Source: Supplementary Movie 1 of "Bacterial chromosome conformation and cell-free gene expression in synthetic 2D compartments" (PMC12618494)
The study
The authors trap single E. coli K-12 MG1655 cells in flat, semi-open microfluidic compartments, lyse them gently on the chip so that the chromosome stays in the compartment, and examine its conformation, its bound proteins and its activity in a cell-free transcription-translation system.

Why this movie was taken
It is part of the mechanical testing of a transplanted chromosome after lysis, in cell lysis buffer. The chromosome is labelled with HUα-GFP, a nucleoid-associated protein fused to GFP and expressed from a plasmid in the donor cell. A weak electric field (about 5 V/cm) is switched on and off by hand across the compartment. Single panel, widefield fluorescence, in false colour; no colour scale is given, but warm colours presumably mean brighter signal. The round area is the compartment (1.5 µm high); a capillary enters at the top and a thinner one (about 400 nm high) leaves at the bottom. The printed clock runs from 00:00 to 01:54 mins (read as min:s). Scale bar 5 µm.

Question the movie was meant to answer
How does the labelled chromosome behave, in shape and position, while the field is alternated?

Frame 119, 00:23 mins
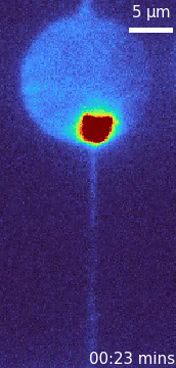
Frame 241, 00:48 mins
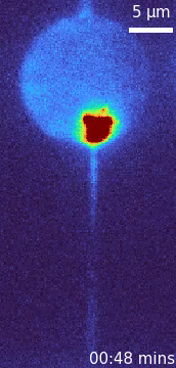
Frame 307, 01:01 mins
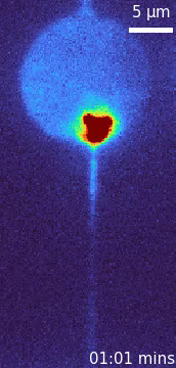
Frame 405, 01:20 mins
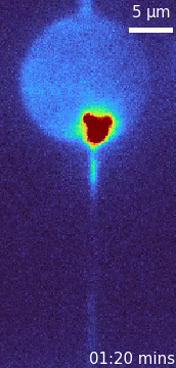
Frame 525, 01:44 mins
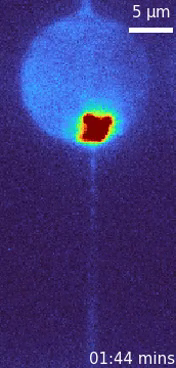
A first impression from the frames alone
Pull-to-pull conditioning: dense DNA enters in larger amounts and stalls progressively deeper. The densest signal lies about 1-2.5 µm inside in the first pulls, near 3.5 µm in pulls 6-8, then near 4, 5 and 6 µm in pulls 9-11, with further clumps deeper in pull 12. Labelled DNA in the capillary grows despite general dimming. The core's area still recovers each time, so the body stays connected while becoming easier to draw out. This resembles mechanical conditioning (softening of a network under repeated load), probably from loops disentangling or weak DNA-protein bridges breaking. A hand-applied field that grew stronger would look the same. The movie holds a partial internal gauge: the speed of the leading tip as it first enters, before the tether matters, should report the local field. The last pulls seem to enter somewhat faster by eye, so part of the trend may be voltage.

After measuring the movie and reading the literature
Tugged bacterial chromosome gives more DNA in later pulls
When one freed bacterial chromosome was pulled thirteen times into a narrow channel, the last pulls drew in about four times more labelled DNA than the first although the leading end reached about as far, but whether pulling, ageing, light or an unrecorded rise in voltage caused this is untested.

A chromosome freed from one E. coli cell sits at the mouth of a narrow capillary and is tugged in by a hand-switched field. The first reader saw later tugs bring in more DNA and suggested softening. The tests that would decide the cause, equal recorded pulses, unpulled aged controls, a light control and more chromosomes, are not available.

The increase itself is seen. Over 13 pulls the capillary signal at a fixed delay rises from about 2000 to 9100 units (rho 0.95), against resting noise of about 25 and general dimming of about 11%. Clipping intensities keeps it. It is uneven: 9 of 12 successive changes are up, 3 are down, pulls 6 to 10 show no significant trend, and much of the rise comes as two steps, at pull 6 and around pull 11. Reach stays at 12.3 to 14.0 µm in all 13 pulls, so later pulls carry more DNA per length.

The deeper-stall claim is overstated. Bright positions near 3.6, 5.8 and 9.0 µm recur between pulls and partly in the resting baseline. Corrected depths tend deeper in late pulls, and clumps do travel, but the stated progression of 4, 5 and 6 µm is not clean.

I also tested memory through DNA left in the channel. At a matched delay after release the residue shows no trend, and after the last pull it grows without pulling. That idea is withdrawn.

For a change in the chromosome: amount does not follow front speed, rise time or recoil, and two pairs, 8 with 12 and 9 with 13, keep similar front paths after brightness matching yet differ 1.6-fold in amount. Pull 13 began near the level pull 12 reached by creeping. Against: the earliest pulls do not match pull 13 in front path, the gauge is coarse and brightness-biased, and a step-like rise suits a hand-set field. Time, pull number and cumulative hold fit equally, so ageing or light damage cannot be separated from pulling. Loops versus protein bridges is inference.

The paper plots pulls 5 to 13 in Fig. 2b, normalises cycles in Fig. 2c, calls stretching reversible and leaves further mechanics unanalysed because of possible electroosmotic flow. Fig. 1 and Supplementary Fig. 3 show no pull series. The nearest result opened is rupture events concentrated in the first stretch of human mitotic chromosomes. No other movie opened shows pulling. What is left as new is a single-chromosome observation without a settled cause.

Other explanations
1. Stronger or faster hand-applied field in later pulls (about 45%). For: manual field; step-like rise at pulls 6 and 11; 3 falls in 12; early pulls not front-matched to pull 13. Against: reach nearly flat in 13 of 13 pulls, though reach may be limited by loop length; 2 brightness-matched pairs differ 1.6-fold.

2. Ageing after lysis or light damage, independent of pulling (about 20%, inside the pool above). For: time, pull number and hold fit equally. Against: the one long rest, 6.6 s before pull 5, gave no jump (2803, below pull 3).

3. Chance choice of the loop at the mouth (about 10% as sole cause). For: pull 4 has a different pattern; falls at pulls 4, 7, 8. Against: rho 0.95.

4. Threading memory through residue left in the capillary. Tested and not supported: no trend at matched delay.

5. Display artefact. Rejected for amount (saturation and dimming act against it; clipping keeps it). It explains part of the clump-depth claim.

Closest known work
Nearest opened: PMC9117150 (passages read): human mitotic chromosomes, three consecutive stretch cycles; reversible up to 300 pN, small rupture events most abundant in the first stretch (23% of curves against 14% of third). Same: dependence on earlier pulls. Differs: eukaryotic, calibrated force, no draw-out into a channel. Left as new: only the observation that one lysed bacterial chromosome gave more DNA in later pulls at similar reach; its cause is open.

PMC13658011 (passages read): local stiffness differences in chromosomes; no cycle-dependent softening in the passages returned.

PMC11873781 (passages read): bacterial nucleoid extraction in microchambers; no electric pulling in the passages returned.

PMC7362171 (abstract only): stress-softening of filled rubber, general analogue.

Searches returned no bacterial case; they match titles and abstracts only, so this is weak evidence of absence.

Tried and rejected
- Residue as voltage-independent memory, claimed in my first draft: matched-delay values have no trend, and the final residue grows without a pull. Withdrawn.
- Normalised arrival-time front speeds: negative or infinite values; discarded.
- Threshold-3 front speed: contaminated by core glow (3.4 against 13 µm/s after dimming).
- Free-protein signal in far capillary, compartment and inlet as field gauge: no consistent response and no positive control, so it counts for nothing.
- Recoil time: no independent relation with amount.
- Core saturated area: falls from about 658 to 530 but confounded with dimming.

